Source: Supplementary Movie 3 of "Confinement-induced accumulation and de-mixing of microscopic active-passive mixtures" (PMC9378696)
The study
The authors mix a swimming single-celled alga with two flagella, Chlamydomonas reinhardtii (strain CC-125, radius about 4-5 µm), with passive polystyrene beads (10 µm diameter) in thin microfluidic channels (14-20 µm deep). They film the mixture, track the beads and study how the swimmers affect bead motion in a confined space.

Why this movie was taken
It is a close view of encounters between beads and algae, supporting the analysis of the timing of bead movements. Transmitted light with a long-pass filter (765 nm) to avoid phototactic responses; no fluorescent marker. One panel; the two horizontal dark lines appear to be the channel side walls. The round objects with a thick dark ring and small bright centre appear to be the beads, and the more oval, bright ones the algae (inferred from shape; no labels). Recorded at 10 frames per second, 0.55 µm per original pixel; the supplied movie appears enlarged. No clock or scale bar; the channel width is not stated for this movie.

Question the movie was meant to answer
What happens to a bead and to an alga when they meet, and how does the alga swim afterwards?

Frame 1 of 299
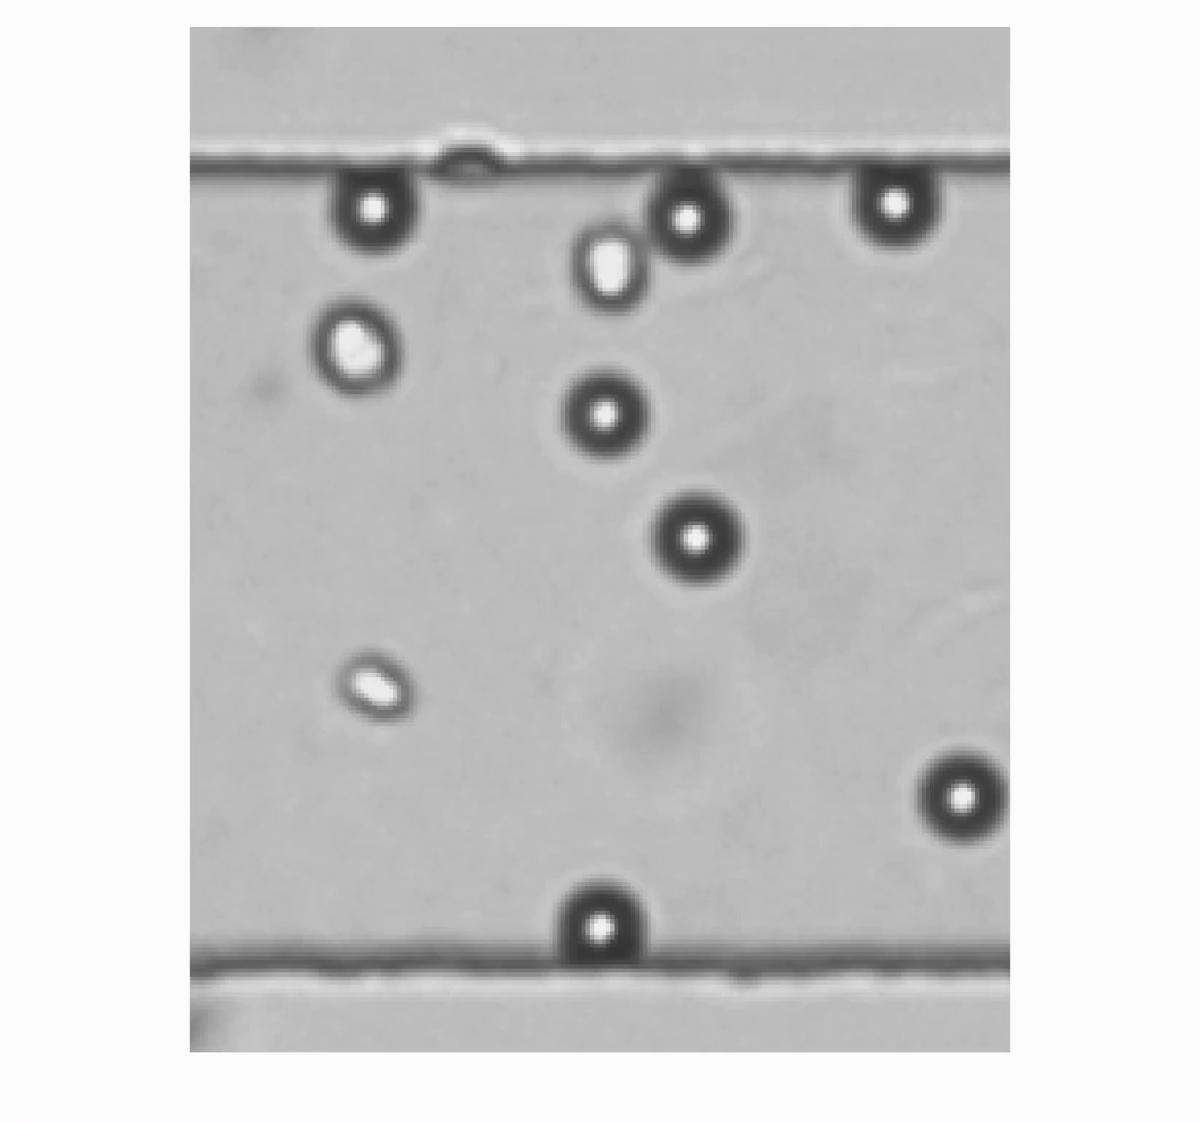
The system pairs a living motor with inert cargo. Each *Chlamydomonas* cell pulls itself forward with two anterior flagella; other work shows a breaststroke-like beat at roughly 50 Hz and speeds near 100 µm/s in open fluid, with a slow helical spin of the body. At this scale viscosity dominates, so motion stops almost as soon as force stops. A 10 µm polystyrene bead barely diffuses by itself, so large displacements should come from passing algae, through the flow they stir up or through direct contact. The shallow channel keeps both in nearly one layer, which makes head-on encounters likely. Tight confinement also slows the cells, makes their paths more tortuous and reshapes their flows: mean speed fell from about 120 µm/s in a 30 µm gap to about 4 µm/s in a 10 µm gap (PMC8758135). Illumination beyond 765 nm should leave the algal photoreceptors unstimulated, so turns here should not be light-steered. The experiment asks whether a meeting pushes, drags or merely jostles the bead, and whether it redirects the alga.

At the start, three algae share the channel with seven beads, three of them along one side wall and one at the other. One alga already lies against, or almost against, a wall-side bead, while the other two are in open fluid; defocus widens every outline, so outlines that meet can still hide a gap of 2–3 µm. The flagella are not resolved, and a single frame cannot show which cells are swimming or whether that contact is active.

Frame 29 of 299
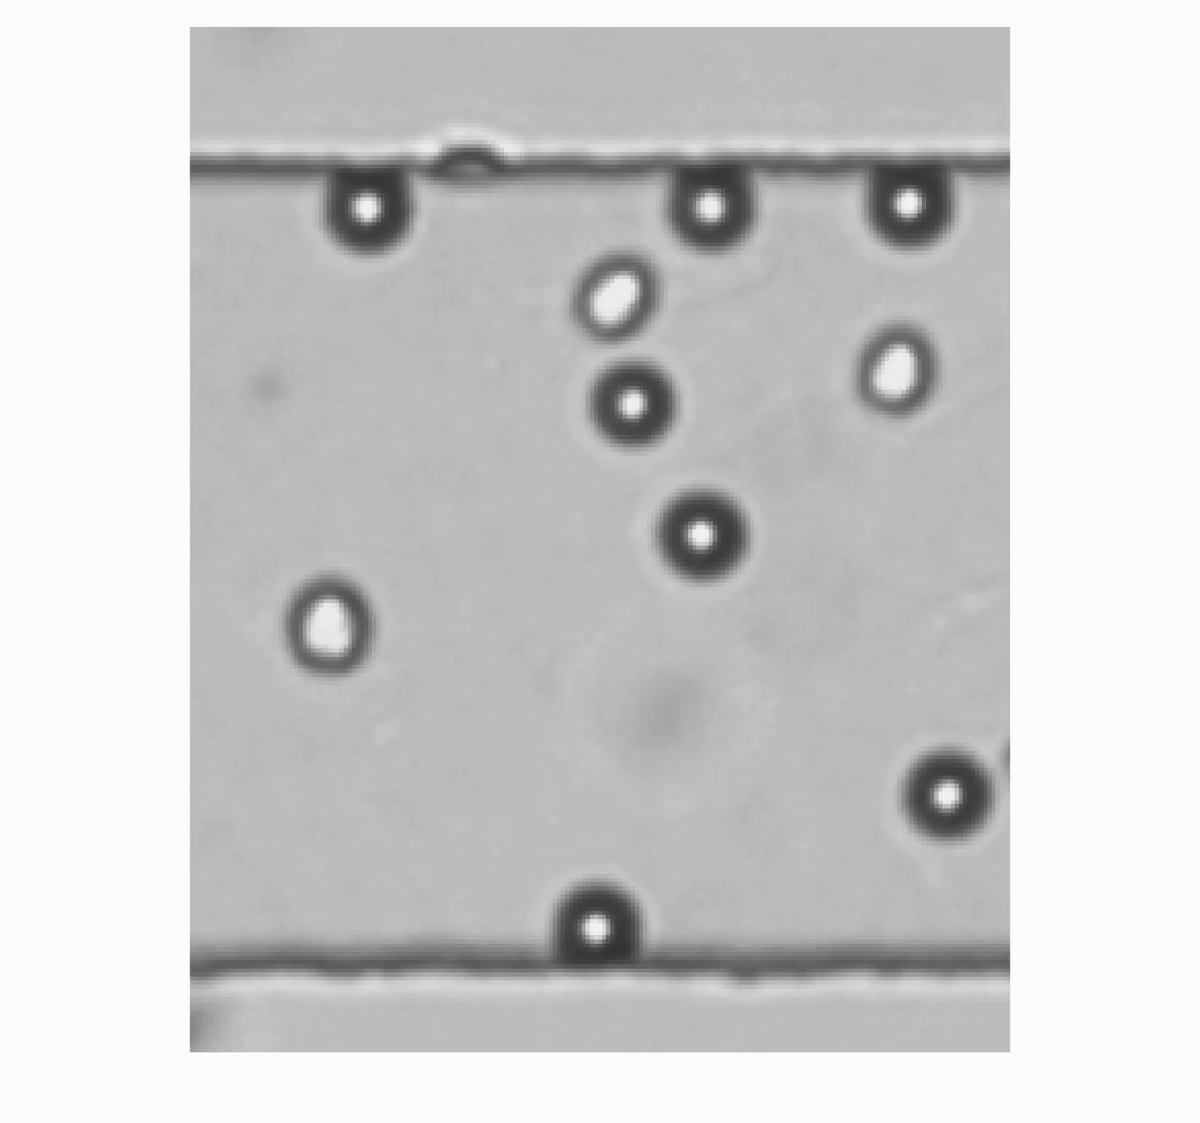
The alga beside the middle wall bead is an active partner: over about 2.8 s it stays close while its body turns stepwise, always in the same sense, through roughly 220°. During the first 2 s the bead slides along the wall by about 5 µm, then drifts back about 2 µm as the cell withdraws. That fits force from beating flagella or body contact, in a cell pivoting rather than swimming straight past. The cell then nears the next bead, which shifts about 4 µm sideways within the last half second although several micrometres still separate the two surfaces. Unresolved flagella, about 11 µm long in other work (PMC8758135), or the flow they drive, probably bridge that gap.

Away from beads, one alga glides steadily toward the far side wall at about 14 µm/s, and the smaller one leaves the view after about 2 s at roughly 30 µm/s. Both are far below the usual 100 µm/s, probably because the shallow channel adds drag. A fourth alga enters and passes the third wall-side bead no closer than about 18 µm, centre to centre; that bead nonetheless slides nearly 3 µm along the wall, opposite to the cell's travel, an early sign that flow alone can move beads.

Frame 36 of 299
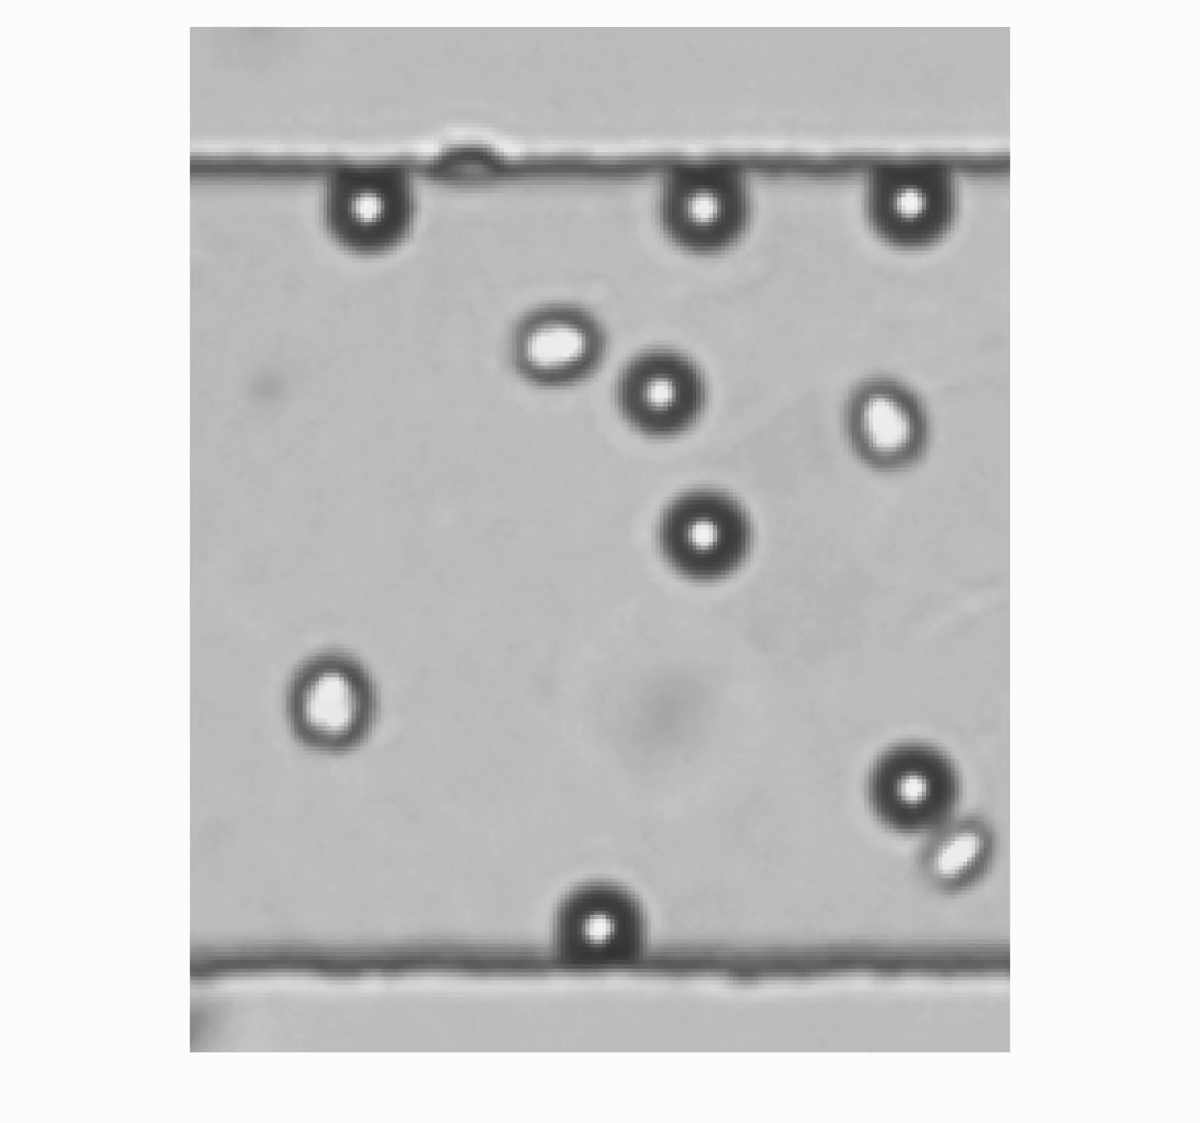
Two meetings show that beads move most while an alga works at close range. A small, narrow alga enters from the other end of the view, too far from where the earlier small cell left to be the same one, and meets the bead near the far side wall. The bead jumps about 4 µm within 0.4 s, then almost stops as the cell slows and slips around its side, still alongside. The push is probably strongest while the cell's thrust points into the bead; once the cell slides along the surface, little of that force is transmitted.

The first alga instead circles the second bead by about 57°, its body turning as it goes, then begins to move away. The bead shifts about 4 µm in roughly the opposite direction, as expected if unresolved flagella push against it or the fluid between them. The neighbouring bead barely moves, so this disturbance is short-ranged.

The alga away from beads keeps its nearly straight course at about 15 µm/s, a useful control.

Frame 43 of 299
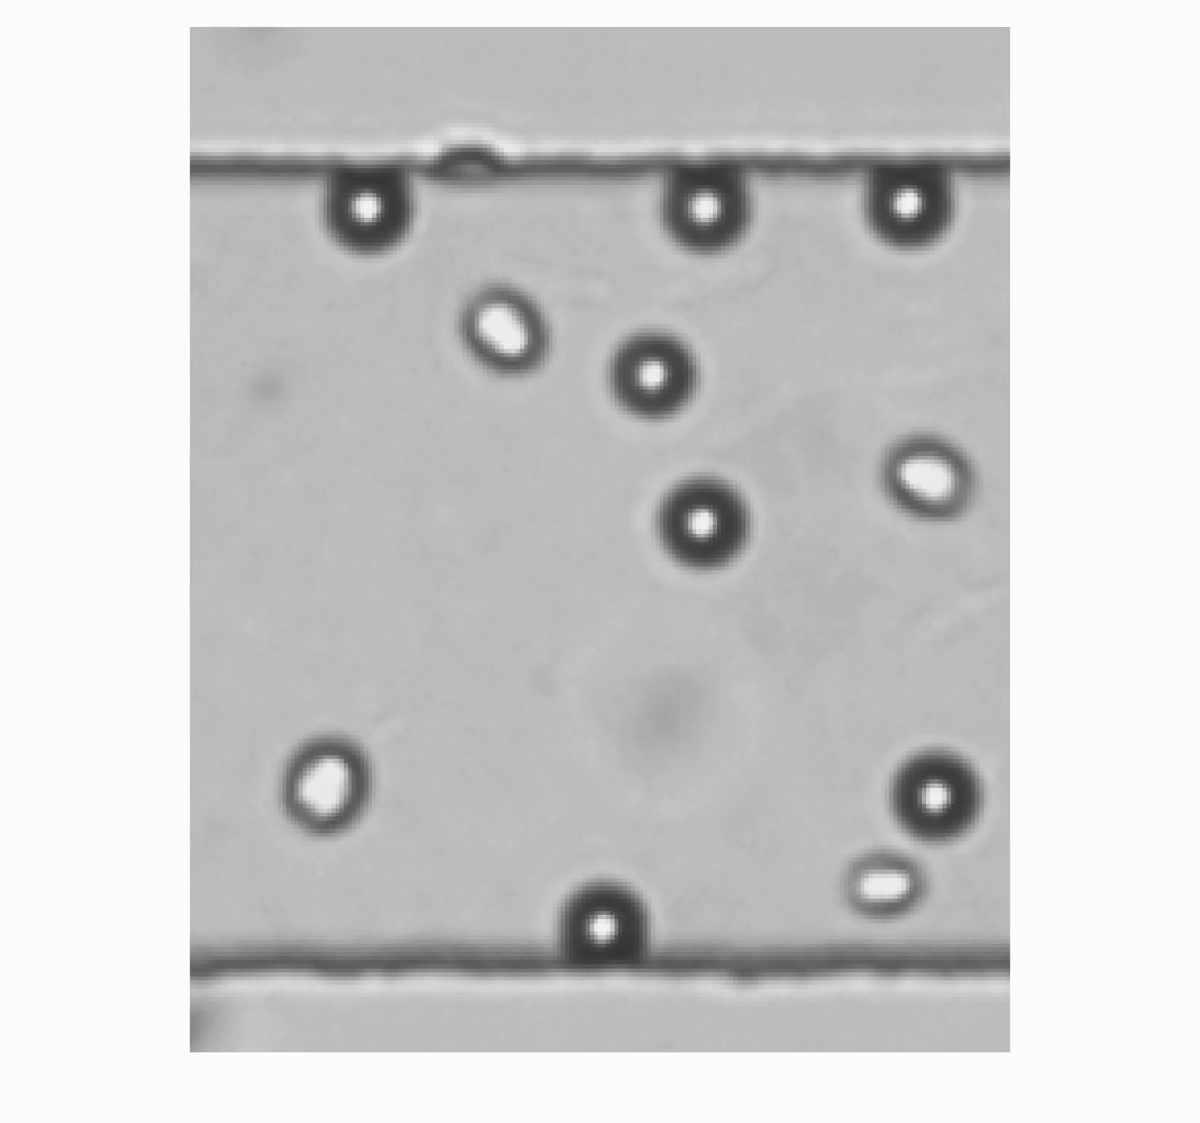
Both meetings end with the alga leaving freely and the bead displaced, so the bead acts as a temporary obstacle rather than carried cargo. The narrow alga slides off its bead, turns almost parallel to the far side wall and speeds up from roughly 12 to 20 µm/s. Its bead moves about 3 µm, mainly in the opposite direction and mostly as the bodies separate. That corrects my earlier idea that a sliding cell transmits little force; its unresolved flagella probably drive fluid backward against the bead.

The first alga withdraws at about 11 µm/s while its body turns about 60°. Its bead drifts nearly 3 µm, partly after the departing cell, slowing as the gap widens, consistent with fading flow from the cell. The neighbouring bead also creeps about 1.5 µm roughly the same way with no cell touching it, so some disturbance reaches farther than I suggested.

The fourth alga curves and turns about 45° in open fluid, so turning alone is no proof of a collision response.

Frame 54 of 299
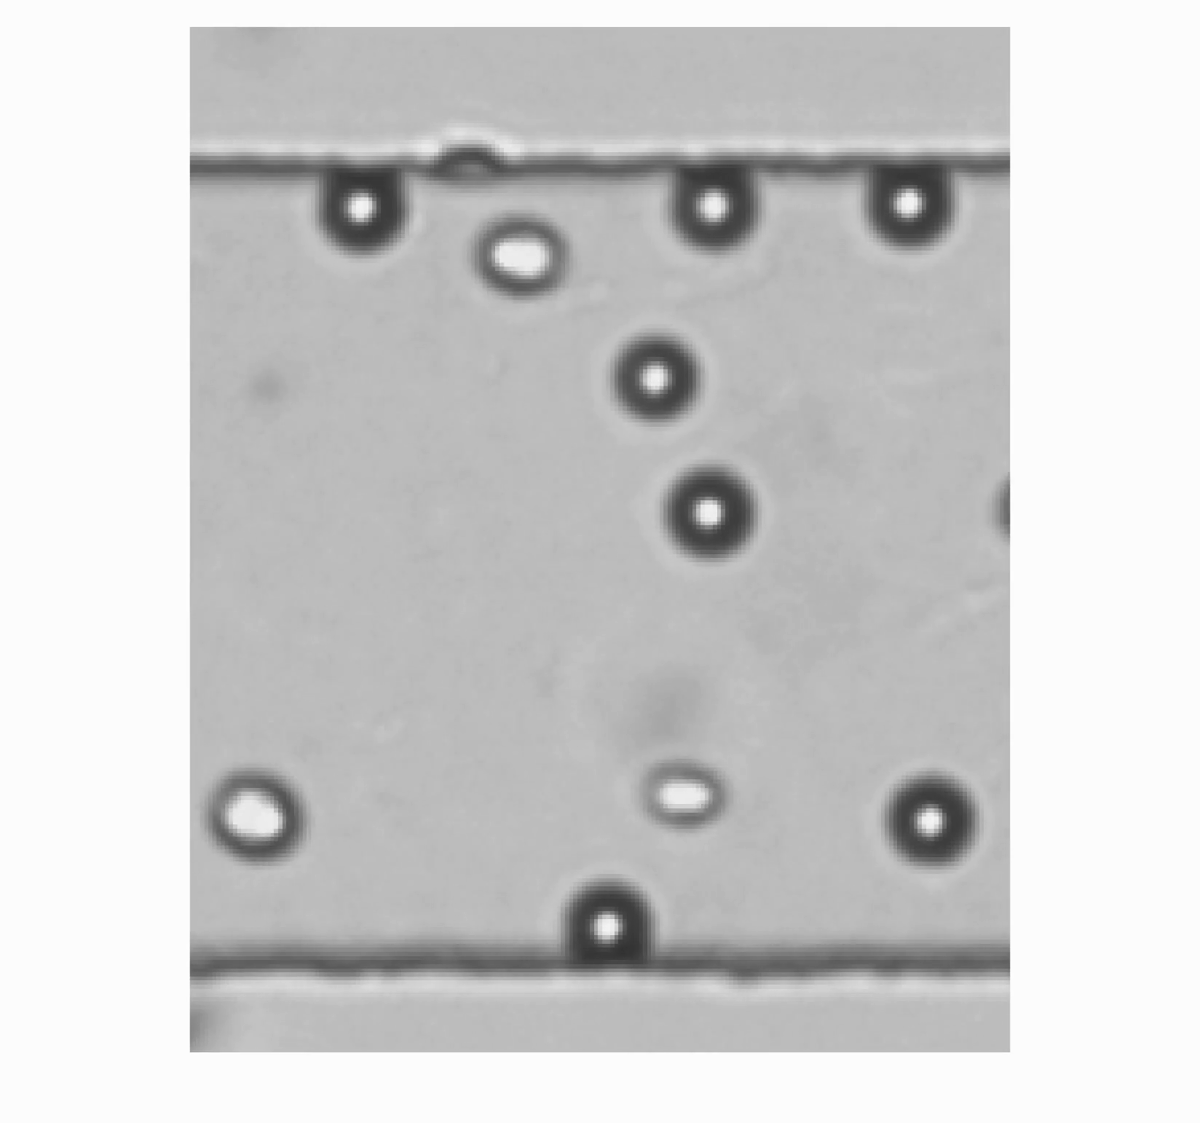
The algae keep reorienting without touching anything, so a changed heading cannot by itself be credited to a bead. The cell I used as a straight-swimming control bends its path through roughly 75° and runs parallel to the far side wall, still over 10 µm away; it no longer serves as a steady control. The first alga makes a near U-turn in 1.1 s, its body swinging about 140° with its path, at 14–16 µm/s and with every bead centre at least about 17 µm away. It turns in the same sense as during its earlier meetings. Uneven beating of the two flagella probably drives such turns, though flagella sensing the wall or bead are possible.

The narrow alga angles away from the far side wall and accelerates from about 20 to 30 µm/s, so its earlier meeting left swimming unimpaired. Its former bead drifts 3 µm toward the wall, probably at first in the cell's fading flow. A mid-channel bead also creeps 1–2 µm with no alga nearby, supporting weak longer-range disturbance. The fourth alga leaves the view without meeting a bead.

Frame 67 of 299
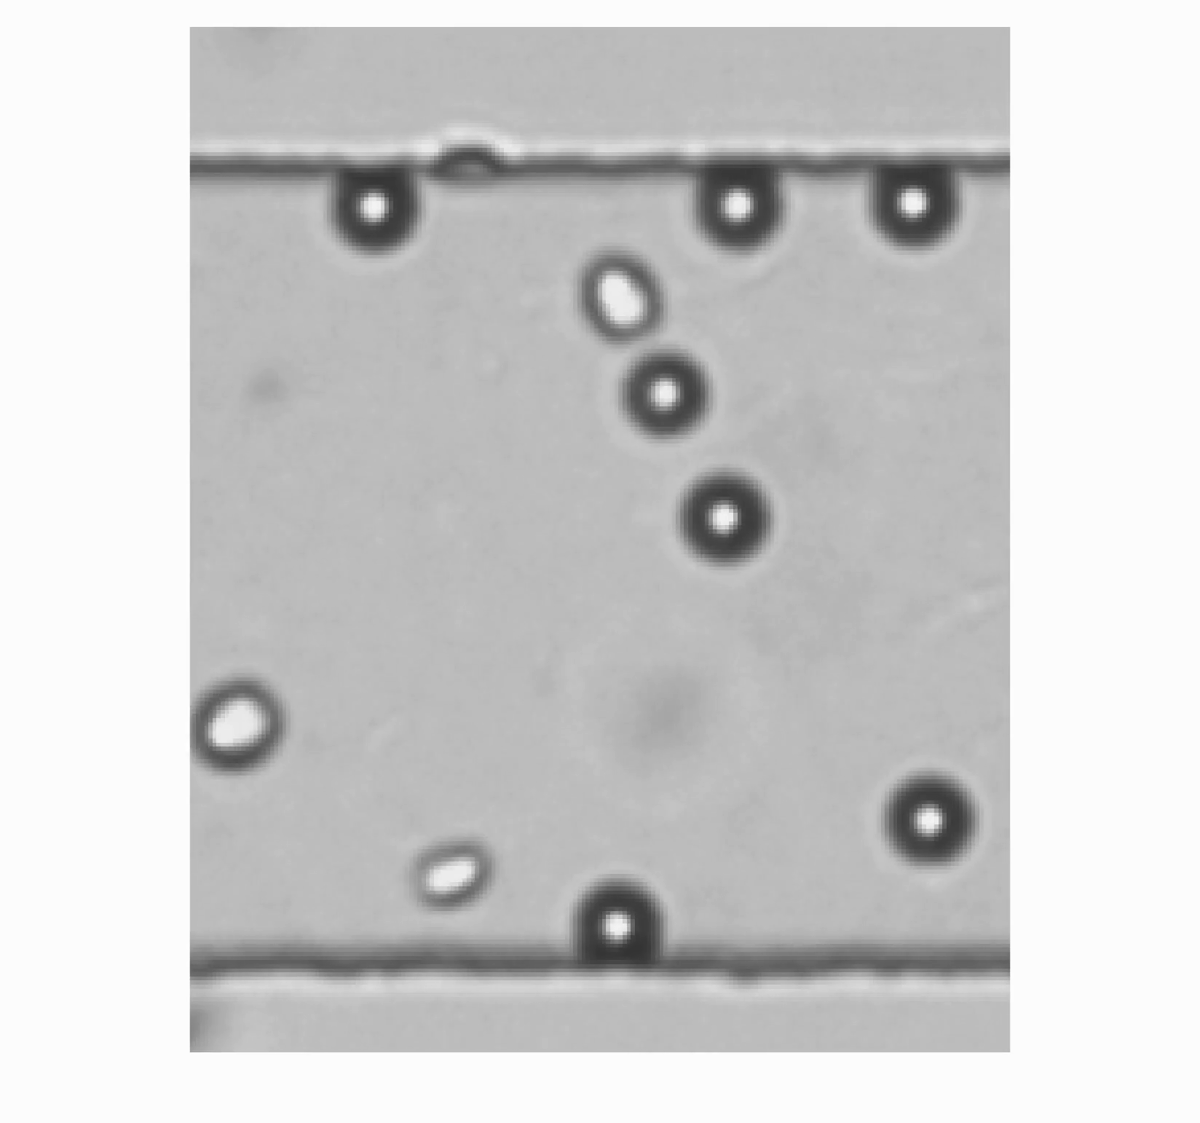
The first alga turns away from one bead and into another, so a new meeting begins with the cell's own reorientation. It swims toward the middle wall-side bead at about 14 µm/s, then curves by roughly 80° while still some 9 µm short. It slows to about 9 µm/s and ends a few micrometres from the upper mid-channel bead, body pointing at it. Its unresolved flagella probably reach that bead first. The wall-side bead slides more than 3 µm away, mostly before the turn, and the target bead retreats about 2 µm before the bodies meet. Confined swimming may push fluid forward, but nearly all the beads creep the same way along the channel, the wall-side ones by 0.6–3 µm, so slow background drift could contribute.

The largest alga makes a loop of roughly 130° with no bead nearby, holding about 14 µm/s, more evidence that turning needs no bead. The narrow alga passes the far-wall bead no closer than about 18 µm, then veers toward the far side wall and slows from about 30 to 20 µm/s with its body still short of it, perhaps through wall drag or flagellar contact.

